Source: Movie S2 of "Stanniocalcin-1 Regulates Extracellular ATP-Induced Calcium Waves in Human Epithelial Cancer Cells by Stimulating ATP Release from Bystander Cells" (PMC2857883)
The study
The authors mechanically injure confluent monolayers of human epithelial cancer cells, image intracellular calcium live, and test whether STC1, a secreted protein, affects the calcium response to injury.

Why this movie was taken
It is the STC1-treated member of a pair; Movie S1 is the mechanically stimulated A549 monolayer without added STC1. Confluent A549 human lung cancer epithelial cells were loaded with Fluo-4 (green, brighter when calcium rises) and, according to the matching figure, pre-incubated with 500 ng/mL STC1 for 10 min. The injury is a linear scratch made by hand with a bent p200 pipette tip. Single panel, widefield fluorescence at 37°C. Images were collected at 2 frames/s; playback is stated as 10× original speed. No clock is printed, and the time of the scratch in the file is not stated. The caption gives magnification 40×, but the methods describe a 4× objective. The yellow vertical bar at lower right is probably a scale bar; its label is not legible here.

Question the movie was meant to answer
How does the calcium signal in an STC1-pretreated monolayer behave over space and time around a scratch, compared with an untreated one?

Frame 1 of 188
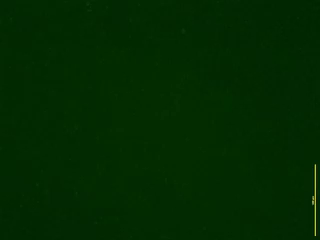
The A549 cells, a lung cancer line derived from alveolar epithelium, are at rest here, holding cytosolic calcium low. In cells generally, pumps in the plasma membrane and endoplasmic reticulum keep free calcium near 100 nM, roughly ten-thousandfold below the medium, so Fluo-4 binds little calcium and stays dim. The frame fits that: the monolayer is almost uniformly dark, with only a few faint specks that could be slightly more active, dying or heavily dye-loaded cells. No scratch edge or band of bright cells is visible, so the injury has probably not yet happened, although cell outlines are too faint to confirm that the sheet is intact.

In other epithelia, wounding raises calcium in two ways. Torn or stretched cells admit it directly, and they release ATP, which diffuses to neighbours and activates P2Y receptors, whose Gq–phospholipase C–IP3 pathway empties the endoplasmic reticulum. Gap junctions can also pass the signal on. Ectonucleotidases and calcium pumps then end it.

The scratch will test how far, how strongly and how long this signal travels after STC1 pretreatment. STC1 could alter ATP release, ATP breakdown, receptor signalling or calcium clearance; Fluo-4 alone reports only the resulting calcium, and the effect of STC1 requires comparison with Movie S1.

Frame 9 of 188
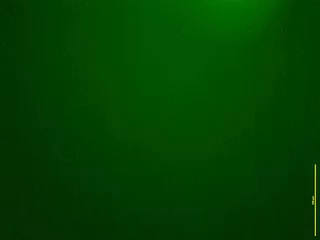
The A549 cells are probably still at resting calcium, and the sudden brightening is more likely the pipette tip arriving than a calcium response. The cells stay dark and steady for most of the interval. Then a smooth haze covers much of the field, shifts sideways within about one frame and becomes brightest at the upper edge, while the side it first lit dims again. Fluo-4 in responding cells should give cell-shaped signals that start at an injury and fade over seconds as pumps clear calcium. Here no cells stand out within the haze, which fits out-of-focus light scattered or emitted by plastic above the sheet.

The haze could hide a weak early rise, and fluid pushed by the tip could already be shearing cells and releasing some ATP, but neither can be seen. No scratch edge is visible, so contact with the monolayer is unconfirmed, and this glow says nothing yet about STC1.

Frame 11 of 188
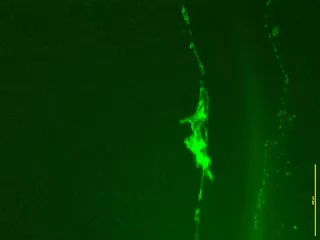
The monolayer has now been wounded, and the A549 cells along the cut are the first to show high Fluo-4 signal. The tip crosses as a bright, blurred mass and is largely gone one frame later, about half a second if every acquired frame was kept; this supports the earlier reading of the haze. It leaves two roughly parallel lines of bright cells, probably the margins of a cell-free strip.

Calcium is probably pouring down its steep gradient through torn or stretched membranes in these edge cells, a direct effect that needs no messenger. The very bright tangle on one margin is probably sheet peeled up and crumpled by the tip, so stacked dye adds to any calcium rise. The opposite margin is dotted and weaker, perhaps because fewer cells there were damaged or some lost their dye.

Cells behind both margins remain dark. Released ATP needs time to diffuse, and P2Y–IP3 signalling typically lags by seconds, so this early silence cannot be credited to STC1.

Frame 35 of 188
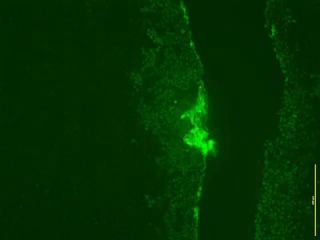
The injury signal is now passing from the cut edge into cells the tip probably did not tear. Behind the first-lit margin, A549 cells raise calcium row after row, and the ragged front is about one scratch width deep after about 12 s if every acquired frame was kept. The opposite margin responds earlier: a broad band is lit within about 2 s, and scattered responders reach the edge of view by about 8 s, so its further spread is hidden. That weakens my suggestion that fewer cells were damaged there; the tip's wake may have carried ATP that way.

ATP from torn cells, acting through P2Y receptors and IP3, fits this delayed spread and the scattered responders ahead of the front; A549 cells carry P2Y2 receptors [PMC3210789]. Gap junctions could contribute, but nothing has crossed the dark, cell-free strip to test that. The loose tangle shifts and folds, supporting peeled sheet.

Cells of the opposite band peak about 5 s after the scratch and have lost roughly a fifth of their rise by now, so calcium clearance has probably begun where the response came first, though dye bleaching or leakage could contribute. Cells on the first-lit side are still near their peak, and distant cells remain dark. STC1 pretreatment therefore does not abolish the wave; whether it changes reach or duration needs Movie S1.

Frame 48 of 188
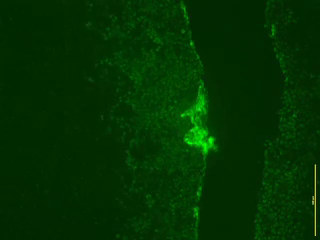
The A549 cells are still relaying the injury signal outward: over about 6.5 s, if every acquired frame was kept, the ragged front recruits many more rows behind the first-lit margin and advances by roughly half the scratch's width. It shows no obvious slowing. ATP diffusing passively from a brief source should spread ever more slowly, so ATP released by responding cells, or medium still moving after the tip's passage, may be helping; neither is visible here.

Cells beyond a dark patch near the peeled sheet light up while the patch stays quiet. A messenger in the medium could pass over such cells, supporting ATP, although gap junctions could carry a signal around them. The patch could be poorly loaded, unresponsive or sparsely populated.

Cells nearer the cut on the first-lit side stay close to their peak, whereas the opposite band, which responded first, keeps fading and loses roughly another sixth of its signal. That order fits calcium pumps lowering each cell's rise some seconds after it starts. The peeled sheet dims by a similar fraction, so dye leakage or bleaching could contribute. STC1-treated cells thus sustain a broad, advancing response while the earliest responders probably begin to recover.

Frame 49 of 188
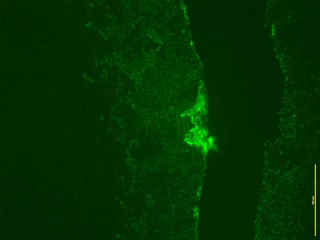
The A549 wave is still recruiting cells at its outer front, while cells nearer the cut may already be clearing calcium. Small clusters newly stand out beyond the ragged front, most clearly in its upper half, and the dark patch near the peeled sheet stays quiet. The interior of the responding zone and the opposite band both look dimmer and less grainy, although the peeled sheet hardly changes.

All this appears within one frame, about 0.5 s if every acquired frame was kept. Pumps returning calcium to the endoplasmic reticulum and medium usually need seconds, and cells on opposite sides of the gap would not be expected to recover together. A video-compression refresh probably reveals several frames' change at once, so neither front speed nor decay rate can be read from this step.

The opposite band was already dimming gradually before this step, so part of the recovery there is probably real. Whether STC1 speeds it remains untested here.

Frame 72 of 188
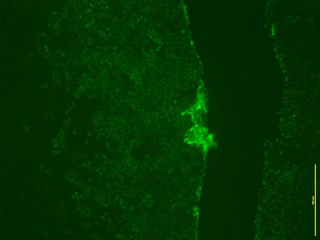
The A549 cells are still carrying the injury signal outward about 30 s after the scratch, if every acquired frame was kept. Over the last 11 s or so the front advances by roughly two-thirds of the scratch's width, at most slightly slower than before. This still fits ATP release by responding cells or moving medium better than diffusion from one brief source. The leading edge is now faint and broken, with isolated responders ahead of it, as if many cells there are near their response threshold.

A dim strip remains behind one advancing cluster, and the dark patch near the peeled sheet is now surrounded yet still quiet. Both show the signal getting past non-responders, favouring a messenger in the medium without excluding gap junctions.

Behind the front, signal follows the order of arrival. The opposite band loses about a quarter of its remaining signal, many inner cells on the first-lit side lose about a sixth, and cells roughly one scratch width out are only now at their peak. All stay above rest, so clearance by pumps is probably under way but slow; lingering ATP or store-operated calcium entry could be holding it back. The STC1-treated sheet has not curtailed the wave so far.

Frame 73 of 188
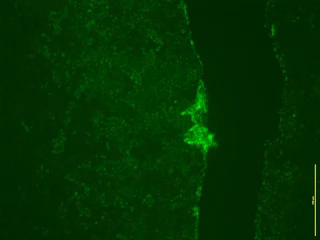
The A549 wave is still reaching new cells at its outer edge, while many cells behind it are probably partway back toward resting calcium. Small clusters at and just beyond the broken front stand out more clearly, especially in its upper half. The zone nearer the cut and the band across the gap both look dimmer and less grainy, yet many cells there remain brighter than the cell-free strip.

As at frame 49, these changes appear together within about half a second, too fast for coordinated pumping on both sides of a gap, so a video-compression refresh is again probably showing accumulated change. The step continues a slow decline already visible in both places, which calcium pumps could produce as ATP is diluted or degraded. The opposite band, the first to respond broadly, is the farthest along and keeps only about a third of its peak signal. The peeled sheet barely dims in this step, arguing against an overall loss of brightness. Neither decay rate nor any STC1 effect can be read from the step itself.

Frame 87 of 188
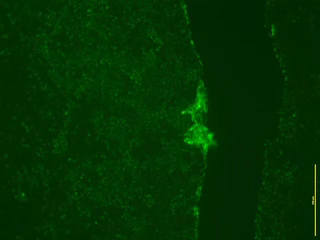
The A549 sheet is moving from outward recruitment toward recovery. About 38 s after the scratch, if every acquired frame was kept, cells far behind the first-lit margin are still raising calcium: faint responders now reach almost to the edge of view, and a small distant cluster brightens and stays lit. The front has broken into scattered cells, as expected if ATP there is near the threshold for P2Y receptors and cells differ in sensitivity.

Nearer the cut, Fluo-4 signal declines gradually over these 7 s, while the peeled sheet stays bright. This supports partial clearance better than the earlier abrupt steps did, probably by SERCA and plasma-membrane pumps as IP3 falls. Receptor desensitization or ATP breakdown could contribute. The opposite band changes little and the margin cells stay bright, so recovery is neither uniform nor complete.

The wave has therefore crossed most of the visible sheet despite STC1; its final reach may lie outside the field.

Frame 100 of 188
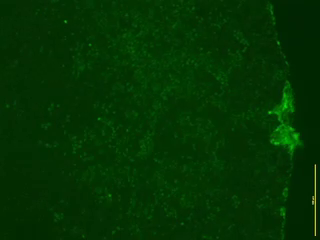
The A549 wave has gone past the old edge of view, confirming that its reach lay outside the field. The microscope field is moved further into the sheet (the wound is not closing), so the far margin is lost and previously hidden cells appear. About 44 s after the scratch, if every acquired frame was kept, scattered clusters with raised Fluo-4 signal extend roughly three scratch widths from the cut. Beyond them most cells look dim, so this is probably the current outer edge, where ATP may be near the P2Y threshold. When these cells responded cannot be known, and a few isolated bright points may simply be heavily loaded or dying cells.

Nearer the cut, the signal is faint and patchy while the peeled sheet stays bright, consistent with continuing calcium clearance, although motion blur and compression prevent a rate estimate. STC1 has not confined the wave to the wound edge, but whether it shortens the reach needs Movie S1.

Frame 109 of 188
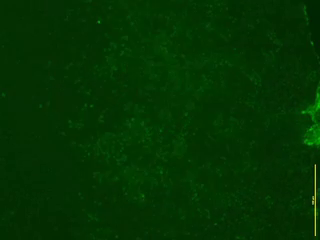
The A549 wave is still recruiting cells far from the wound, about 48 s after the scratch if every acquired frame was kept, but mostly by filling in its outer zone rather than advancing quickly. While the view is steady, a distant patch roughly level with the peeled sheet turns from scattered responders into a denser group over about 3 s. Some of these cells are therefore responding now, rather than simply retaining an earlier rise. Staggered activation fits ATP slowly accumulating to the P2Y threshold in cells of differing sensitivity, although ATP release by neighbours or gap junctions could contribute.

The view then moves farther into the sheet, exposing mostly dark cells with very few bright points, which supports an outer limit near here for now. Nearer the cut the signal stays faint, consistent with continued calcium clearance; blur from the move accounts for some late loss of detail. STC1-treated cells thus still respond at long range, but whether that range is shortened needs Movie S1.

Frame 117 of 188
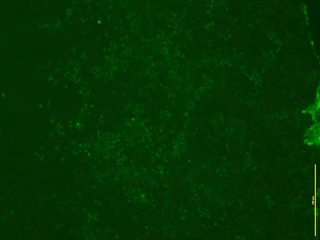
The A549 wave is still moving outward about 53 s after the scratch, if every acquired frame was kept, so my suggestion that it had nearly reached its limit was premature. With the view now steady, small clusters light up one after another in previously dark sheet beyond the old edge, both level with the peeled sheet and farther along the wound, and most stay lit. Part of the extra cell detail in the first second or so is image sharpness returning after the field was moved, but the later, separate onsets are real recruitment.

The new responders are patchy and leave a dark pocket between them, as expected if ATP is only just reaching the P2Y threshold of the more sensitive cells. A few isolated bright points hardly change as the wave arrives, so they are probably heavily loaded or dying cells. Cells nearer the cut stay dim, in keeping with calcium clearance behind the front. STC1 pretreatment has still not stopped the spread at this distance.

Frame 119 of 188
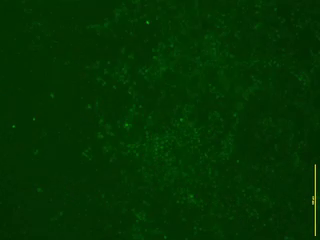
The A549 cells' calcium pattern stays essentially the same over this interval, about 1 s if every acquired frame was kept. The microscope field moves farther into the sheet, taking the wound margin and peeled sheet out of view, while the same responding clusters, dark pockets and isolated bright points keep their arrangement. The brief dimming and return of cell detail is motion blur and refocusing of the image, not calcium falling and rising again.

The newly exposed sheet is mostly dark, with a few isolated points and faint small groups. Most cells there are therefore probably still at rest, with ATP below their P2Y threshold, but these few could be early responders or simply heavily loaded or dying cells, because their earlier state was out of view. After the last field move I set the limit too early, so this dark sheet is best treated as a baseline: later onsets here would show STC1-treated cells still relaying the signal.

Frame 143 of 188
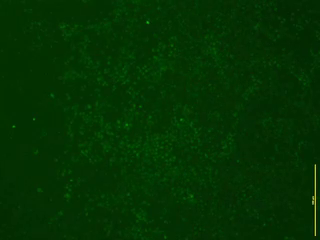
The A549 cells are still relaying the signal into sheet that was dark at the last field move, about 66 s after the scratch if every acquired frame was kept. With the view steady, faint patches appear one after another beyond the old edge, the gaps behind them fill in, and the ragged front moves roughly several cell rows farther out over 12 s. Some early sharpening may be refocusing, but the staggered later onsets are real recruitment.

The isolated bright points ahead of the front hardly change, so they are more likely heavily loaded or dying cells than early responders. Many recently recruited cells stay lit, while signal toward the wound is weaker and patchy, consistent with calcium clearance lagging well behind the front. Such late, long-range spread probably needs ATP release by responding cells or moving medium, though gap junctions may contribute locally. STC1 pretreatment has not stopped propagation even here; any slowing or shortening needs Movie S1.

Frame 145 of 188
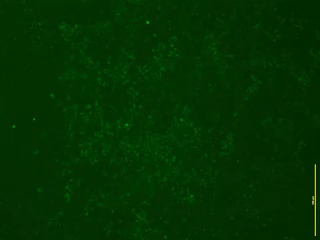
The A549 cells' calcium pattern probably did not change over this second (if every acquired frame was kept). The outer front holds its position, no new cluster clearly lights up beyond it, and the isolated bright points ahead stay put.

Recently recruited cells and those nearer the wound lose brightness and fine grain together. Cells that responded many seconds apart would not be expected to clear calcium in step, and SERCA and plasma-membrane pumps usually need seconds. The same abrupt softening came at frames 49 and 73, so all three fall on a 24-frame rhythm, pointing to a periodic compression refresh that discards weak cell detail. I earlier read those steps as revealing accumulated change; they are weaker evidence for clearance than I suggested, and the gradual dimming up to frame 87 is better support.

The denser responding groups remain recognisable through the refresh, so calcium is probably still raised there. Neither recovery nor an STC1 effect can be read from this step.

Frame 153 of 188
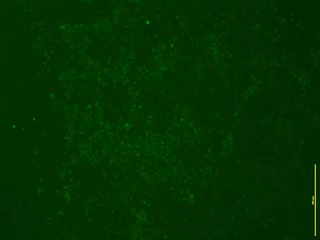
The A549 wave is again recruiting cells at its outer edge about 71 s after the scratch, if every acquired frame was kept. Over these 4 s, faint cells light up in the previously dark sheet just beyond the front. They are clearest in its upper half, with a faint one near the two isolated bright points. They appear at different moments and persist, so returning image detail alone is a poor explanation. Many cells there have probably only just reached the P2Y threshold as ATP arrives, so the pause in my last note was too brief to mark a limit.

Meanwhile, a cluster well behind the front loses its brightest spots gradually, and signal toward the wound stays patchy. Because the isolated points hold their brightness, this fits local calcium clearance by SERCA and plasma-membrane pumps better than bleaching or the compression refresh, although weak signal makes a rate unreliable. STC1-pretreated cells thus still combine onward spread with recovery behind.

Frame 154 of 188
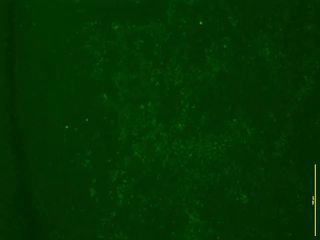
The A549 cells' calcium pattern has not detectably changed over this half second, if every acquired frame was kept. The microscope field moves farther from the wound, and the responding clusters, dark pockets and isolated bright points all shift together in the same arrangement. Some groups look smeared or faded, which is motion blur rather than calcium clearance.

The newly exposed strip shows almost no distinct bright cells, so the cells there are probably still at rest, with ATP below their P2Y threshold; weak responders could be lost in the blur. A dark, slightly curved band crosses its far side. I suspect this is the edge or shadow of the culture well, though a gap in the sheet or uneven lighting is possible. If the sheet ends there, the wave's final reach may be set by the dish rather than by STC1, which would matter when comparing with Movie S1. Onsets in this quiet strip once the view steadies would show continued spread.

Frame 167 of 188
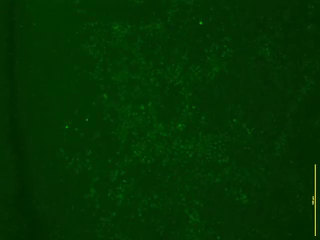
The A549 wave is still recruiting cells about 78 s after the scratch, if every acquired frame was kept. Over these 6.5 s, with the view steady, a patch of previously dark sheet just farther along the wound from the two isolated bright points lights up. A few cells appear first, then more join, and the patch extends outward to about the level of the outer point. Some early gain in detail is the image recovering from the field move, but this later growth is local and outward, so it is real recruitment. Gaps behind the front also fill in, probably as less sensitive cells reach their P2Y threshold.

The two isolated points do not brighten as responders draw level, which again suggests heavily loaded or dying cells. Sheet between the front and the dark band stays quiet, so the wave has not visibly reached that possible boundary. STC1-pretreated cells therefore still pass the signal on; whether more slowly than untreated cells needs Movie S1.

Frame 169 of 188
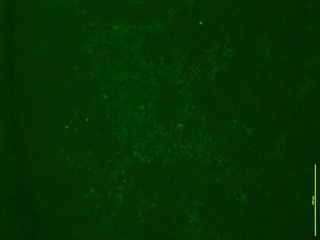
The A549 cells' calcium pattern probably did not change over this second, if every acquired frame was kept. Newly recruited cells near the two isolated bright points, denser groups behind them and cells nearer the wound all lose fine detail together. Cells that responded many seconds apart should not clear calcium in step, and the patch near the points had only just lit up, so SERCA and plasma-membrane pumps are an unlikely cause. The loss also comes exactly 24 frames after the one at frame 145, as the suspected compression refresh predicts, which strengthens that explanation.

The brighter responders and the isolated points stay in place, so calcium is probably still raised in the main responding groups. No new cluster clearly appears between the front and the dark band, but weak onsets could be lost in this step. It therefore shows neither that the wave has stopped nor that STC1 has hastened recovery.

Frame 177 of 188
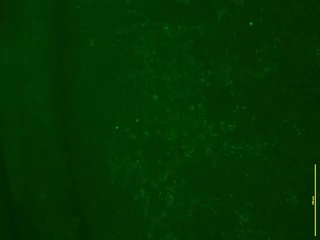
The A549 wave is still reaching new cells about 83 s after the scratch, if every acquired frame was kept, though recruitment is now sparse. While the view is steady, a faint small group emerges in the quiet strip between the front and the dark band, and a cell or two beside the isolated bright points strengthens slightly. The faint group keeps its place among its neighbours when the field then moves outward, so it is probably a real, weak response. An onset ahead of the continuous front fits sensitive cells meeting ATP near their P2Y threshold; gap junctions alone would not readily skip the quiet cells between.

Most earlier responders hold their signal until the move, whose blur explains the later loss of detail.

Beyond the dark band lies almost smooth glow, with no cell pattern and only one faint blurred spot. This modestly supports the well-edge idea, but resting cells would also be hard to see, and the spot could be a cell or debris. Within this view, the dish may limit the wave before STC1 does.

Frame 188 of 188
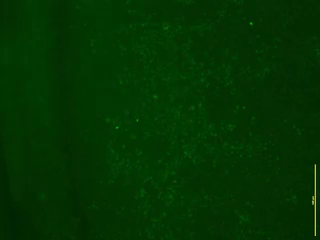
The A549 cells are still relaying the injury signal as the movie ends, about 88 s after the scratch if every acquired frame was kept. With the view steady, a small group just beyond the outer isolated bright point lights up within about 3 s and stays lit, and the patch farther along the wound from it gains cells. Some of the denser grain elsewhere is detail returning after the field move, but this local, persistent onset is real recruitment. ATP is probably still bringing sensitive cells to their P2Y threshold, while the two isolated points again hardly respond.

A few clusters behind the front soften, in keeping with calcium clearance, though compression could contribute. Most sheet next to the dark band stays quiet, so neither the dish edge nor exhausted signalling has visibly stopped the wave. The round spot beyond the band becomes clear as detail returns; it may be a cell or debris, so the sheet need not end at the band.

STC1 pretreatment thus leaves a long-range wave intact for nearly 90 s. Whether it alters speed, strength, reach or recovery needs Movie S1, and moving the field prevents following any one region from start to finish.

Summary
Scratching raises calcium in A549 cells at the cut, and a signal then carries the rise into uninjured cells. The cells rest dark until the tip crosses at about frames 10–11. Margin cells then light up within about half a second, probably as calcium enters through torn membranes. A ragged wave follows, fitting ATP acting through P2Y receptors and IP3; A549 cells carry P2Y2 receptors [PMC3210789]. If every acquired frame was kept, and after allowing for the field moves, the front lies roughly 1.6 scratch widths from the cut at 19 s (frame 49), 3.7 at 49 s (frame 109), 5 at 71 s (frame 153) and just over 5 at 88 s (frame 188). It advances at a nearly steady 0.07 scratch widths per second for about 45 s, then slows to about 0.02. Behind it, signal fades over tens of seconds, first in the band across the gap, which keeps about a third of its peak by frame 73, probably as SERCA and plasma-membrane pumps clear calcium. New cells still respond at the end. The dark band in the late frames may be the dish edge.

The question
STC1-pretreated cells respond at the wound (frame 11), pass the signal on through frames 35–87, and recruit distant cells until the end (frames 117, 143, 153, 167 and 188). STC1 therefore does not abolish the wave or confine it to the margin. In Movie S1, without added STC1, the scratch is about as wide but the wave is shorter and slower: the front lies about 1 scratch width from the cut at 38 s, against about 2.7 here, and it keeps losing speed while this one stays steady. Cells near the cut in S1 also hold their signal to the end of that movie, at 38 s, whereas here many inner cells have lost about half of their peak by then. The pair therefore suggests that STC1 extends and speeds the wave, and perhaps lets cells recover sooner. It is one scratch per condition, made by hand, and the S1 sheet looks much brighter at rest, so dye loading, exposure or stirring could explain part of the difference. Strength cannot be compared. Moving the field and compression (frames 49, 73, 145 and 169) make decay rates unreliable, and Fluo-4 cannot show which step STC1 affects.

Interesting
First, the wave may travel too far and too steadily for ATP diffusing from the cut alone. If the scratch is 0.3–0.5 mm wide, the front passes 1.5 mm, whereas the diffusion distance in 88 s is a few hundred micrometres, although a strong source could push a threshold front beyond that. The front in Movie S1 slows as diffusion would, and this one does not for 45 s. STC1 could promote ATP release by responding cells, slow ATP breakdown or lower the response threshold; stirred medium could do the same without STC1. In astrocytes, distant cells respond to ATP diffusing from a proximal zone that probably keeps releasing it [PMC5640625], so sustained release is another option. I am moderately sure that something is added to simple diffusion. Test with viscous medium or imposed flow, apyrase, and blockers of ATP release, with and without STC1.

Second, the cells respond patchily, and the wave passes quiet pockets (frames 48–72 and 117). They may differ in P2Y receptors, calcium stores, dye loading or density. The pattern is clear, its cause is not. Test with uniform ATP, then ionomycin, and stain nuclei.

Third, the tip's wake may steer the wave. The far side lights a broad band within about 2 s, before the near side recruits row by row, and it reaches the edge of view by about 8 s, so how far it goes is unknown. In Movie S4, PC3 cells given STC1, the wave runs about three times farther on one side of the scratch than on the other, and in Movie S3, without STC1, it is also lopsided. A reach measured on one side could thus reflect stirring. I am fairly unsure. Test by reversing the scratch direction, using laser wounds, imaging both sides, and adding tracer beads.

